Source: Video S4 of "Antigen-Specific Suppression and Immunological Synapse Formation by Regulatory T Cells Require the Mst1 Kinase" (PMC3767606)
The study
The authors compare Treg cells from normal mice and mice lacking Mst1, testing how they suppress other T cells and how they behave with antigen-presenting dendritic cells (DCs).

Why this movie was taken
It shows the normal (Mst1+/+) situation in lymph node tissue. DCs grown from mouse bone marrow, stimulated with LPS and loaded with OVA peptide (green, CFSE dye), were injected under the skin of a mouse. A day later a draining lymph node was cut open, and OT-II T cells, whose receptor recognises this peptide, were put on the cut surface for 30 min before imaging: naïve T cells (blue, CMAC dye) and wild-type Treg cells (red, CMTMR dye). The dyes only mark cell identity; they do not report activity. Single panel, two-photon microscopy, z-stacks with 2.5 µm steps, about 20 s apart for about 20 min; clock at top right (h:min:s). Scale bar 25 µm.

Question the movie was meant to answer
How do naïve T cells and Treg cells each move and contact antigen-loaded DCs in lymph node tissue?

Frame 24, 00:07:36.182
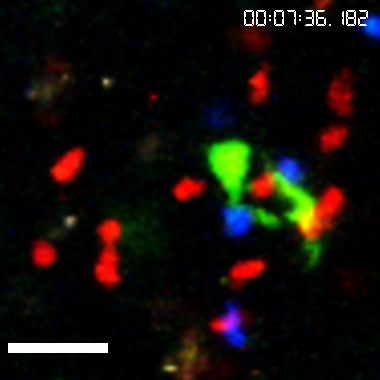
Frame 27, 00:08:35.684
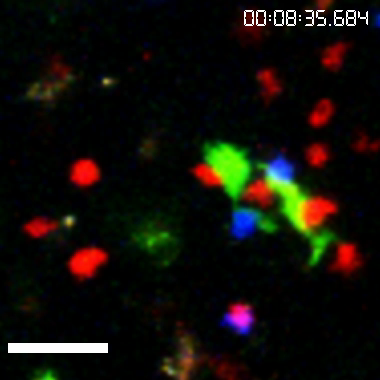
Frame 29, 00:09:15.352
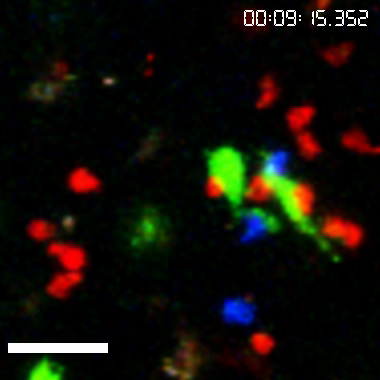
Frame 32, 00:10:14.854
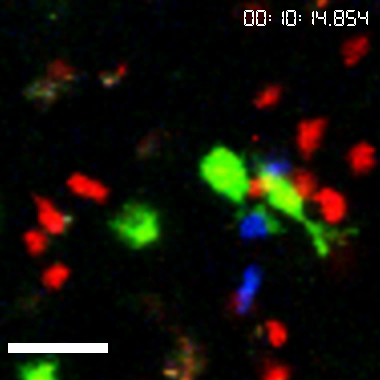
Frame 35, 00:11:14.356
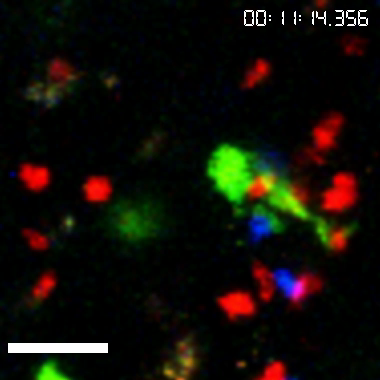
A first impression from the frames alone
A piece of DC membrane stays with the longest-lived naïve cell while both DC bodies move independently. Seen: after the visible link to the lower DC breaks (frame 24), a CFSE-labelled piece keeps bordering the first naïve cell to the end. The upper DC's link appears only intermittently (lost around frames 50 and 60–61), and that DC's body withdraws by several micrometres over the last third. The naïve cell and the piece stay together and hardly follow. Known: CD4 T cells can hold and strip APC membrane, and DC processes can be thinner than two-photon resolution. Inference: a durable contact may survive on a thin tether, or even on a detached DC fragment, so antigen contact may not need the DC body nearby. A process of the lower DC, another DC in depth, or attachment to stroma could give the same picture.

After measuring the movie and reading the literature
T cell stays on a dendritic cell's arm
One naïve T cell keeps bordering the same thin arm of a dendritic cell for about 20 minutes while that cell's body pulls back about 7 micrometres; the arm most likely stretches, but near the end the movie cannot show whether it is still attached.

A T cell reading antigen from a dendritic cell (DC) need not sit on its body: much of a DC is long arms. The first reader asked whether one naïve cell here ends up holding a piece of DC no longer attached to either DC.

The missing proof comes first. In 12 of the last 13 frames the strip's best path to the upper DC is no brighter than a plainly open gap in the same cluster, so no tether is detected. The same kind of measurement does find a visible stalk in Video S6, in 27 of 28 frames. Attachment at the end is therefore inferred, not shown.

What is seen: one naïve cell and one CFSE-bright strip beside it to the last frame, surviving subtraction of the blue dye's spill into green. The upper DC body pulls away 8.2 µm overall and 7.0 µm in the last third; the naïve cell shifts 2.3 µm net, with larger excursions on the way. The lower DC deforms but ends 1.1 µm from its start, so 'both bodies move independently' is too strong.

The strip's history matters most. In the first frames it is part of a bridge joining the two DCs, with the naïve cell already on it. It parts visibly from the lower DC near frame 24. Its link to the upper DC beats the open-gap level in 10 of 12 frames from 24 to 35, dips, and is back at frame 48. Strip and cell both dim later, as a change in depth would cause.

Video S6 shows the ordinary mechanism in one event: a DC body retreats from 7 to 27 µm from a wild-type Treg cell that barely moves, linked by a thin green stalk, then returns. That is a Treg, not a naïve cell, and I saw no clear case in S5.

Best explanation, about 68%: a stretching process of the upper DC. A detached fragment is about 15%. Membrane stripping is unlikely: CFSE fills the cell interior and the strip existed beforehand.

The paper reports stable, almost sessile naïve cells; Figure 5C shows them along DC extensions, and Figure 5E appears to show the S6 Treg, marked only as a contact. The nearest paper opened, PMC6682365, reports contacts of 20 min or more in the same system; PMC5501581 describes DC arms of 20 to 50 µm. What is left is one illustrated case. Why the contact lasts, and whether it signals, is untested.

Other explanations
(a) Detached DC fragment held by the T cell. For: link at open-gap level in 12 of frames 49-61 although the S6 stalk is detected; S5 has an isolated-looking green blob (frames 1-25). Against: the link recovered after earlier dips, and the strip and cell dim together as in a depth change. About 15%.
(b) Process still belonging to the lower DC. For: joined to it through frame 22; lower-path readings of 59-65 in frames 30-35 could be re-joining or overlap. Against: a visible gap in frames 24-29 while the upper link is present. About 9%.
(c) A third DC at another depth. For: the display is flattened from a z-stack. Against: continuity with the early bridge. About 5%.
(d) Trogocytosis or a membrane patch on the T cell. Against: the strip pre-exists, is elongated and carries CFSE; the abstract of PMC2806835 says only membrane-anchored tagged proteins transfer. About 2%.
(e) Pure dye bleed-through. Against: the strip lies beside the cell where blue is low (green 181, blue 17 at frame 30) and survives unmixing. Bleed does add green over the cell itself. Under 1%.

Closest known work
Nearest: PMC6682365 (opened, passages): same OT-II, OVA peptide, LPS-matured bone-marrow DC system in lymph node; stable contacts of at least 20 min. Differs: in the passages read, no DC process or body separation.
PMC5501581 (opened, passages): spleen imaging; more than half of DC volume is dendrites, radiating 20 µm on average and up to about 50 µm, with T cells in contact. So contact far from the body is ordinary. Differs: spleen, CD8 focus; membrane fragments shown on CD8 cells.
PMC8151334 (opened, passages): review; naïve CD4 T cells acquire MHC complexes from DCs, with prolonged signalling after dissociation. Differs: molecular transfer, not a micrometre-scale process.
PMC3852262 (opened, passages): naïve CD4 T cells take APC membrane in culture; no imaging of DC processes.
PMC2806835 (abstract only): only membrane-anchored tagged proteins transfer.
Left as new: one naïve cell followed on one process while the body withdraws about 7 µm, plus one Treg example in S6; an illustration, not a new principle.

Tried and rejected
Late link intensity as proof of a tether: rejected, since an open gap reads 34-48 and the late link 24-39 in 12 of 13 frames.
Late link intensity as proof of a break: not accepted either; a process thinner than the S6 stalk could be missed, though the S6 control moves the odds toward a break.
Step correlations and the independent strip tracker: weak (0.21, 0.49) and lost after about frame 53.
Drift from autofluorescent spots: one mostly stable (0 to -6 px in x, except frame 1 when a T cell passed), the other unusable because cells crossed it.
Frame 1 of the naïve track mixed cells; ignored.
Not possible here: raw z-slices, a membrane or calcium reporter.

